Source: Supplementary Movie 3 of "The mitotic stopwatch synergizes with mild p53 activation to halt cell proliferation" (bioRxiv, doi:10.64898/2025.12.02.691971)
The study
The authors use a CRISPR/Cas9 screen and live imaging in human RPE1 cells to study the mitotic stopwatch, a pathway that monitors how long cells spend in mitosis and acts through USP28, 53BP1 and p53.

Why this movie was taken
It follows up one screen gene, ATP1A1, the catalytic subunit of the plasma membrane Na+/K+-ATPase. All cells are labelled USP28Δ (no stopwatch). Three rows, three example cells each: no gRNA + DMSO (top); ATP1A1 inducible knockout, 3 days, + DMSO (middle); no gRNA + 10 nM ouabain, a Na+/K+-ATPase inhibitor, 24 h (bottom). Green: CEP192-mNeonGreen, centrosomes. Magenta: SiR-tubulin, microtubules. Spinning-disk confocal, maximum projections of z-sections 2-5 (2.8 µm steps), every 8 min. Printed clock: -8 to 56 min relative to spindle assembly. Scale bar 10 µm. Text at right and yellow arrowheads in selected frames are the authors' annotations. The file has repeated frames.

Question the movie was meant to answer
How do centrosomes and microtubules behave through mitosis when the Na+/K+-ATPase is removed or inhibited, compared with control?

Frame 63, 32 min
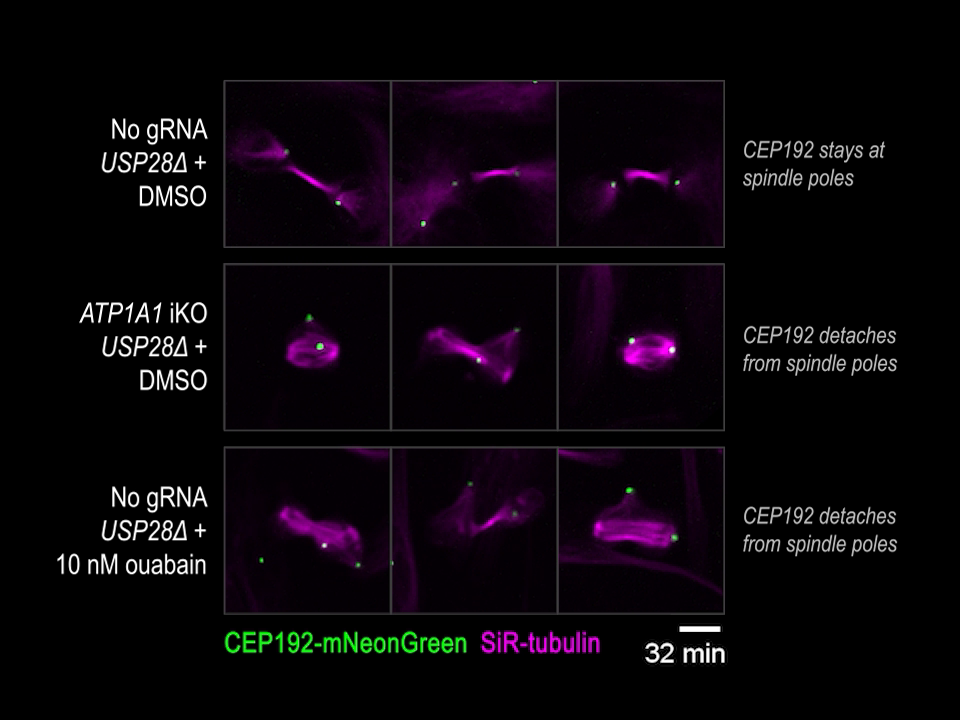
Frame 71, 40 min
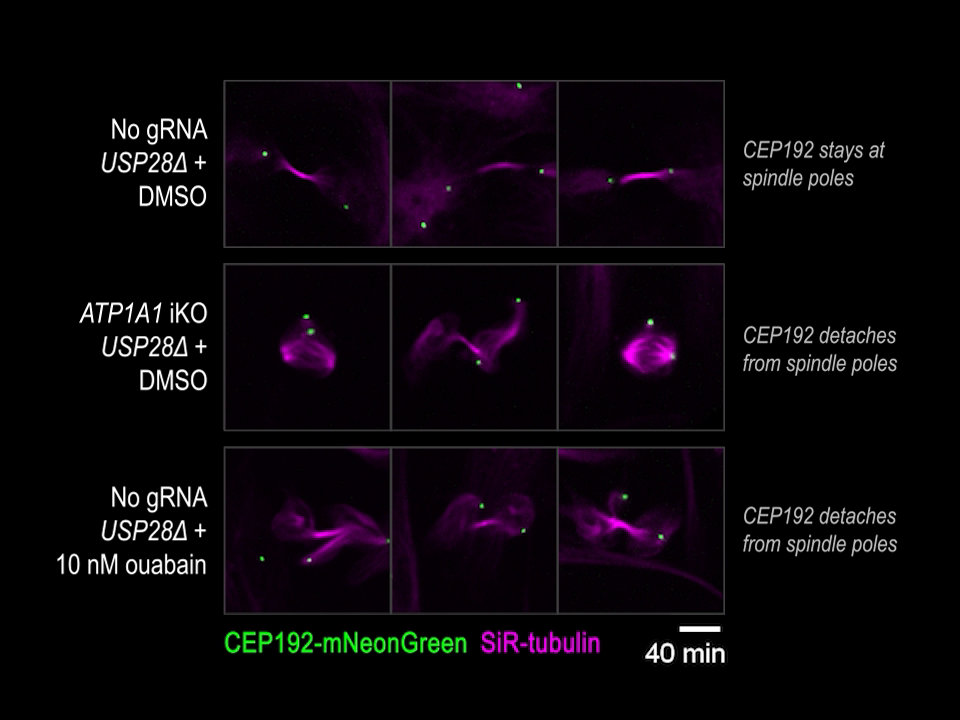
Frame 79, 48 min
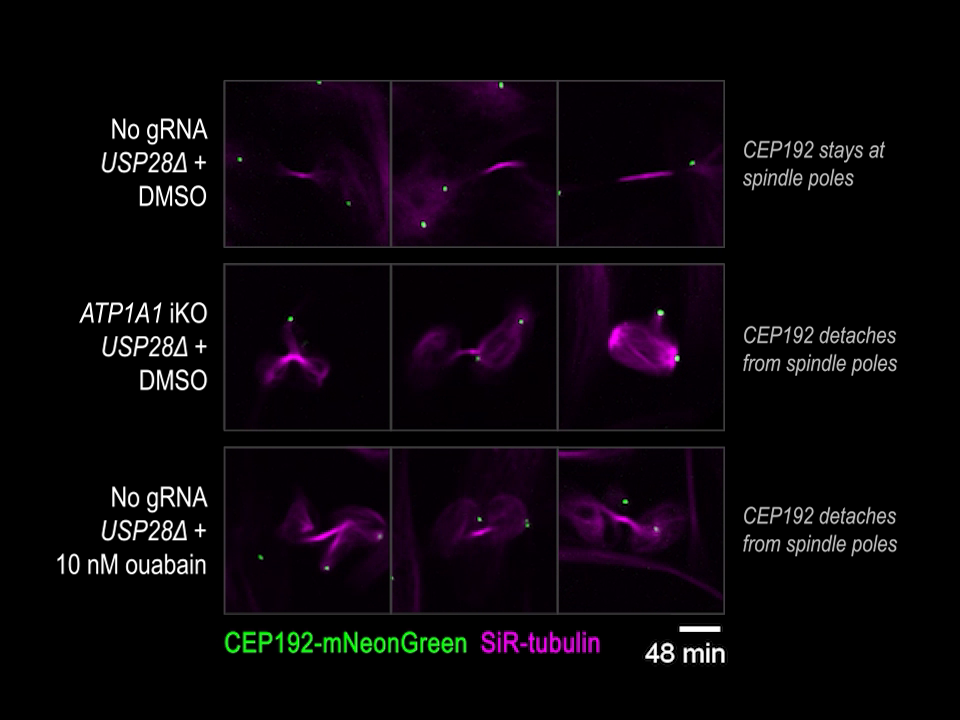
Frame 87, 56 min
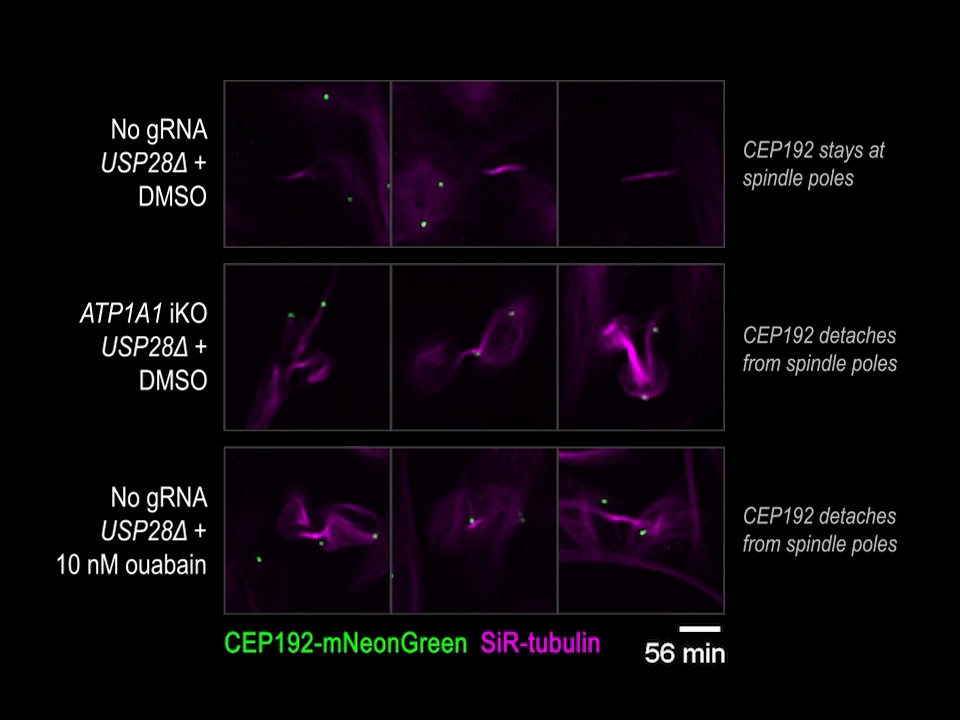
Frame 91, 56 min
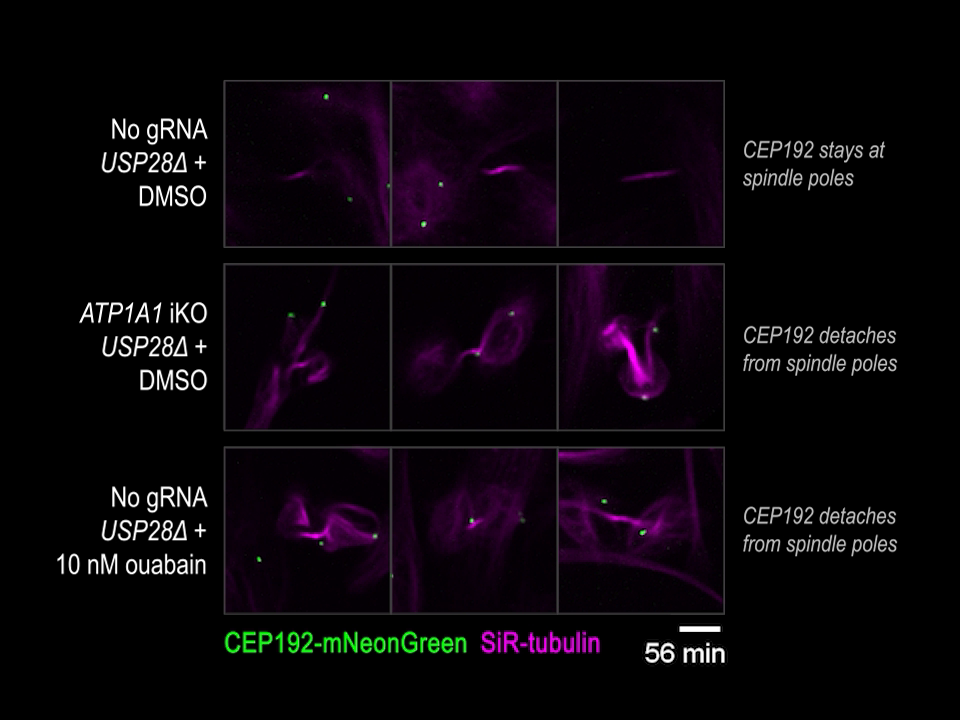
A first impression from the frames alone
Both centrosomes appear to pass to one daughter while the other builds microtubules without a CEP192 focus. Seen: in the middle knockout both foci lie with one daughter at 48-56 min, one of them beside the bridge, and the sister array has no visible focus. The left ouabain cell looks similar, and the free end of the right knockout's central bundle has no focus at 56 min. Inference: a single division could give a two-centrosome and a zero-centrosome daughter. Established: cells without centrosomes take longer in mitosis and trigger the USP28-53BP1-p53 stopwatch, so in USP28-positive cells this could turn a transient defect into arrest one generation later.

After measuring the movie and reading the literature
Detached centrosomes may end in one daughter cell
When the cell's sodium-potassium pump is lost or blocked, centrosomes come off the spindle, and in 2 of the 8 filmed divisions chosen to show this, both lay on the same side at the last frame, apparently leaving the other daughter cell with none.

First, what could not be tested: no membrane, DNA or centriole label, no finished abscission, no daughter followed, and the cells shown in the movies lack USP28. Which daughter owns a centrosome is inferred from position, and the stopwatch consequence is untested.

In a normal division each centrosome stays on one spindle pole, so each daughter gets one. Here centrosomes leave the poles when the Na+/K+-ATPase is knocked out or inhibited. The first reader proposed that both can then pass to one daughter.

Of 8 divisions shown as detachment in two movies, 2 fit, 1 leans that way with conflicting measures, 2 have one focus on each side and 3 cannot be assigned. These are selected examples, so this is not a rate.

The first fit is the middle knockout. Two foci are present throughout, and from 32 to 56 min both lie right of the midpoint between the tubulin arrays; a second measure through tubulin agrees. The left array's green signal is at background. Against it, one focus is at the bridge mouth and drifts toward the midpoint. The claim that the empty side builds microtubules is not supported: its tubulin is flat while the other side's rises.

The second fit is in Supplementary Movie 4. One centrosome crosses the metaphase spindle and joins the other before anaphase; at 48 min both are with the left array by two measures. There is only one telophase frame, and a by-eye bridge measure puts them just 0.5-1.1 um left of centre. The other detachment cell in that movie is undecided.

Where centrosomes did not fully detach they went one to each side: 6 of 6 ouabain cells and 3 of 3 Movie 3 controls. I put the chance that at least one of the two cells is a true two-to-none partition at about 0.7.

The paper counts detachment and prints these cells but does not discuss which daughter gets the centrosomes. The kind of event is known: the nearest paper opened, on CEP215 and HSET, describes complete detachment with abnormal centrosome segregation. What is new is this case with the sodium-potassium pump. RPE-1 cells without centrioles do arrest when p53 is intact, but the mother's own delay could explain the screen hit. Membrane and centrin labels, with both daughters followed to the next mitosis, would decide it.

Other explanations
1. Projection or late sorting: a focus belongs, or later moves, to the other daughter. About 0.35 for the middle knockout, 0.5 for left ouabain, 0.2 for det2. For: no membrane label, the drift toward the bridge, foci that move several um per frame. Against: four consecutive same-side points in the middle knockout and joint anaphase position in det2.

2. A focus outside the imaged sections (one of five dropped). About 0.05 for the middle knockout: both expected foci are seen throughout. A hidden one would have to be a split centriole; a split focus is seen in the middle ouabain cell at 56 min.

3. Bleaching or loss of the marker in the empty daughter: below 0.05, since both foci are still visible elsewhere.

4. Ordinary late movement to the bridge, as in controls. It explains closeness to the bridge but not two foci on one side; scored controls are 1:1 in 3 of 3.

5. For the stopwatch claim, delay in the same mitosis is enough: mean about 35-42 against 20 min, and two successive 50-60 min mitoses arrest daughters. Simpler, and needs no unequal inheritance.

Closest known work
NEAREST: PMC4802056 (Chavali 2016; opened in passages). Same: full centrosome detachment from the spindle; its Supplementary Movie 4 is described as 'complete detachment of centrosomes and abnormal centrosome segregation'; it says poor attachment can cause abnormal segregation and relates correct segregation to p53-dependent loss of cells without centrosomes. Differs: CEP215/HSET, chicken DT40 and cancer cells, no pump, no USP28. I read the description, not the movie. LEFT AS NEW: apparent 2:0 partition after Na+/K+-ATPase loss or inhibition in RPE1, in 2 cells.

PMC11296703 (opened in passages): acentriolar cells have longer mitosis; acentriolar RPE-1 with intact p53 arrest in G1 (citing earlier work). Centrosomes are lost by centrinone or SASS6 deletion, not by partition.

PMC1654144 (opened in passages): review; cells arrest at G1-S after removal of the centrosome. No partition.

PMC5560699 (opened in passages): 100 nM ouabain separates centrosome and nucleus in RPE cells; not a mitotic inheritance result.

PMC5862615 (not opened, opening of abstract): bufalin, prometaphase arrest via Aurora A/B.

PMC5474744 (not opened, opening of abstract): mitotic delay causes centriole disengagement in RPE1; a source of split foci.

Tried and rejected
Left ouabain as a second clear case in Movie 3: rejected, measures disagree. Right knockout: rejected as evidence, anaphase at last frame and straight distance puts one focus slightly left (-0.18). det1 as a repeat: rejected; one focus per side at 36 min (0.39/-0.52), near the midpoint at 42-48 min, path -0.02/-0.18, only 42% and 20% of seed shifts right; the by-eye bridge put both left. 'Builds microtubules': not supported. Automatic lobe clustering fails where neighbours merge or tubulin is dim (Movie 3 middle and right controls, several Movie 4 DMSO panels, early anaphase); those values were not used. In a check the seeds were placed by eye; it recovered the expected one-per-side result in 6 of 6 non-detached cells and in the one control tested. A check was a guessed PMC id, not in the collection; Drosophila and NuMA detachment papers were not read. All ten searches were used.

